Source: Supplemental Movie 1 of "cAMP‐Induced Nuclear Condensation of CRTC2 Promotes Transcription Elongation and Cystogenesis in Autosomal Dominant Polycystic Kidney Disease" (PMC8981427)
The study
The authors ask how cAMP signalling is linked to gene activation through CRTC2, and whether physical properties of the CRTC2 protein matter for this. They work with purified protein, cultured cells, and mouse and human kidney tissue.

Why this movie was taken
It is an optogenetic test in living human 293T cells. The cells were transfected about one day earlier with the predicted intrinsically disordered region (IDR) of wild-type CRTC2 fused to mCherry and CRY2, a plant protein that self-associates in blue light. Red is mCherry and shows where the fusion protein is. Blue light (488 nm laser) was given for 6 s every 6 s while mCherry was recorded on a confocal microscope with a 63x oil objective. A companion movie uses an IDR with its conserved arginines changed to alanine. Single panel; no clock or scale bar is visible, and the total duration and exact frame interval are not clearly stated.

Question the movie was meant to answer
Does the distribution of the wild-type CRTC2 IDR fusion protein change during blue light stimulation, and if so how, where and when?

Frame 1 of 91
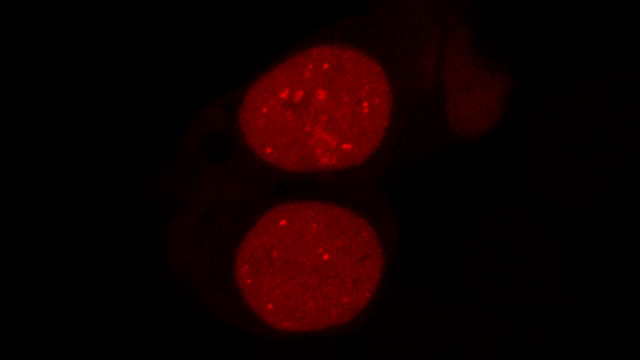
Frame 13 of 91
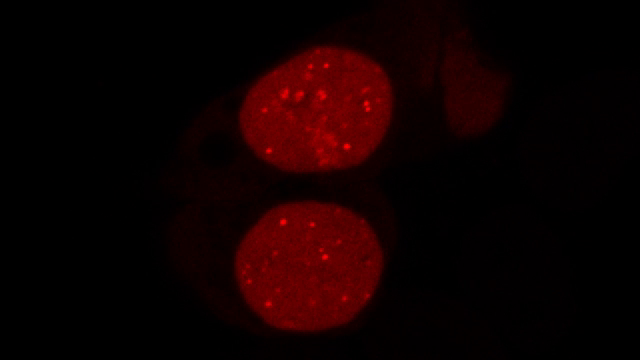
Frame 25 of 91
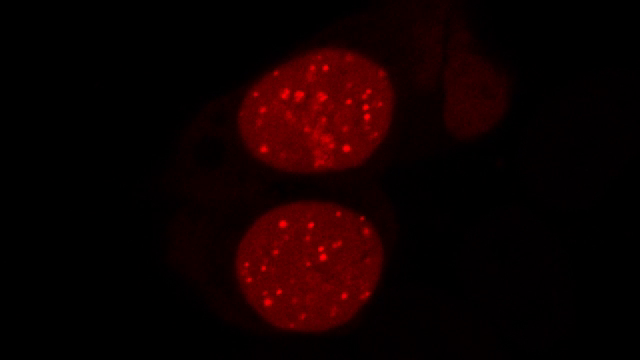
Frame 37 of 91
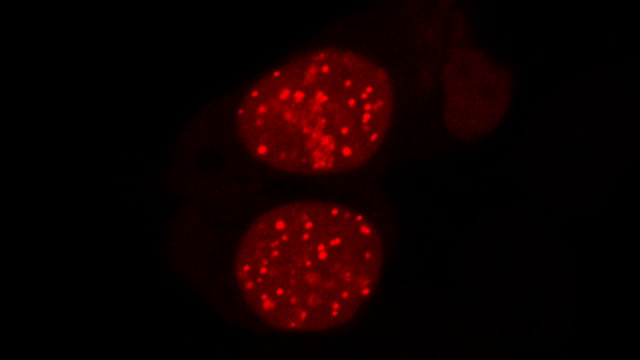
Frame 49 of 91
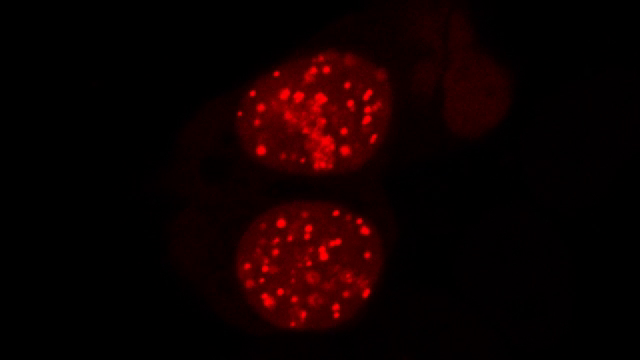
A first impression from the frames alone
A pre-existing patch spreads inward as a connected mesh, apparently filling a zone that began poor in protein. Seen: at frame 1 there is a faint patch at the nuclear edge, and a slightly darker zone just under two of the irregular bodies. From about frame 24 a granular band extends from the patch. By about frames 47-62 it connects to the third irregular body, and haze and strands occupy the formerly darker zone. It keeps brightening to frame 91 without rounding or breaking into droplets. The two other irregular bodies become compact, while the third becomes continuous with the mesh. Inference: the fusion protein may be wetting or loading onto an extended nuclear scaffold (nucleolar surface, a chromatin territory, an RNA-rich network or a nuclear envelope fold) rather than condensing only as droplets. A gel network of touching condensates is an alternative. The notes describe the mesh, but not the filling of a dark zone or the different fates of the three bodies.

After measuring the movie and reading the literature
A nuclear protein mesh brightens without spreading
In one of two bright nuclei, blue light made a clustered gene-regulator fragment build a large connected granular body, which looked as if it spread inward from the nuclear edge but in fact brightened everywhere at about the same time, including in one small spot that began poor in protein.

What cannot be tested comes first: there is one plane, one mesh nucleus, no nuclear marker and no bleaching data, so neither the scaffold nor the material state is known.

In 1 of 2 bright wild-type nuclei, blue light builds a large connected granular body beside the usual round foci. It ends at about a fifth of the measured nuclear area, and its outline gains from 22% to 36% of nuclear signal. The level linking the three early bodies to the edge patch rises from about 1.1 to about 3 times the nucleoplasm, while two isolated foci stay near 1. The first reader saw this correctly. Body 3 does join before bodies 1 and 2, at every level tried, but body 1 never joins at the higher levels and bodies 1 and 2 grow instead of just compacting.

The patch does not spread inward. Times to 20%, 50% and 80% of the rise show no useful trend with distance from the edge (rho 0.01, 0.13, 0.00), whereas the same measurement recovers synthetic fronts with rho above 0.9. A synthetic movie with the same first and last pictures and no front gives the same threshold-crossing trend as the real one. The eye follows uneven starting levels.

One early-dark zone fills, from 0.88 to 2.76 times the nucleoplasm. Two other dark spots do not; a fourth, outside the mesh, does. In the mutant nucleus dark clefts fade without any condensation as the section shrinks, so a lost dark zone alone proves little.

My preferred reading is closely packed sites growing in place until they touch. Peak number hardly changes as the body brightens, and peaks are twice as dense as elsewhere. A pre-existing pattern is only partly supported: 7 of 14 final peaks sit on peaks of frames 1-9, above chance only at the tighter tolerance; the interior starts just 1.05 times the median, and early level does not predict growth there. Focus-shaped spots explain 72% of the picture; the excess lies around the dark zone and may be diffuse loading or foci out of plane.

A nucleolus is a possible scaffold, because the R>A fusion shows holes that these wild-type nuclei lack, but Fig 3b does not show filling.

The paper describes droplets only, and Fig 1h appears to show the other nucleus of this movie. Seeded nuclear condensates and gel-like light-induced clusters are known. This is a modest single case, with a useful warning: apparent spreading can come from uneven starting brightness.

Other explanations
(1) Coating or filling of a specific structure, most plausibly a nucleolus or its rim, about 20%. For: extended fixed outline, one early-dark zone that fills; the R>A fusion has large dark holes in Movie 2 and Fig 1h, absent in both Movie 1 wild-type nuclei; arginine-dependent nucleolar entry is known elsewhere. Against: in Fig 3b the wild-type fusion after light does not clearly fill the CDK9/CycT1 holes; no mesh in the second nucleus; no marker.
(2) Foci at different depths overlapping in one optical section, about 20%, and likely part of the haze. For: ring-shaped and fuzzy objects in both nuclei. Against: many sharp peaks inside the mesh; isolated foci fall to 41-65 at 12 px, while the mesh side of bodies 1 and 2 is at 161 and 141. Not excluded without a z-stack.
(3) Rotation or focus drift as the main cause, about 5%. For: in the R>A movie dark clefts fade with no foci as the section shrinks (area below 0.75x median 919 to 355 px); the WT section also shrinks 6%. Against: fixed landmarks, overshoot to 2.76x, two other dark spots unchanged.
(4) An overexpression or misfolded-protein aggregate present from the start, about 5%: not separable here.

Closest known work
Nearest opened: PMC11238092 (opened, passages): BRD4 condensates nucleate at acetylated chromatin; same idea that local sites set where nuclear condensates form; different protein, no connected body. PMC11018775 (opened, passages): optoFUS gives solid-like, gel-forming light-induced clusters; same class of tool and non-liquid assemblies; used for mRNA condensates, not this protein. PMC12254321 (opened, passages): light-induced nuclear condensates are shaped and slowed by chromatin; different system. PMC9931588 (opened, passages): arginine-rich tails enter and arrest nucleoli, lost on R>A; analogy for rival 1 only, not light-driven. PMC8981427 (source, opened): same movie, reports droplets only. PMC8613291 and PMC13361827 (abstracts only): chromatin slows nucleolar fusion; splicing-factor meshworks. What is left as new: one CRTC2-IDR nucleus with a connected body that rises at the same time throughout. The original optoDroplet paper was not returned by the searches, so absence in print is not shown.

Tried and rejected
Inward front: rejected with positive and negative controls. Threshold crossing as evidence of spread: reproduced by a no-front synthetic movie. My own first claim that 81% of final peaks were pre-marked: narrowed to 7 of 14 in frames 1-9 without the bodies. My first claim that all three bodies join by the end: true only up to level 140. Neighbour blur as sole cause of the dark-zone filling: unlikely from focus profiles, though the 16-spot fit leaves only 25 of 172 grey levels at its marked centre. Lower-nucleus haze as a second mesh: two test spots stayed flat or fell (99 to 89, 101 to 80), although fuzzy clouds are visible. The lower nucleus's dark cleft: replaced by one round focus.

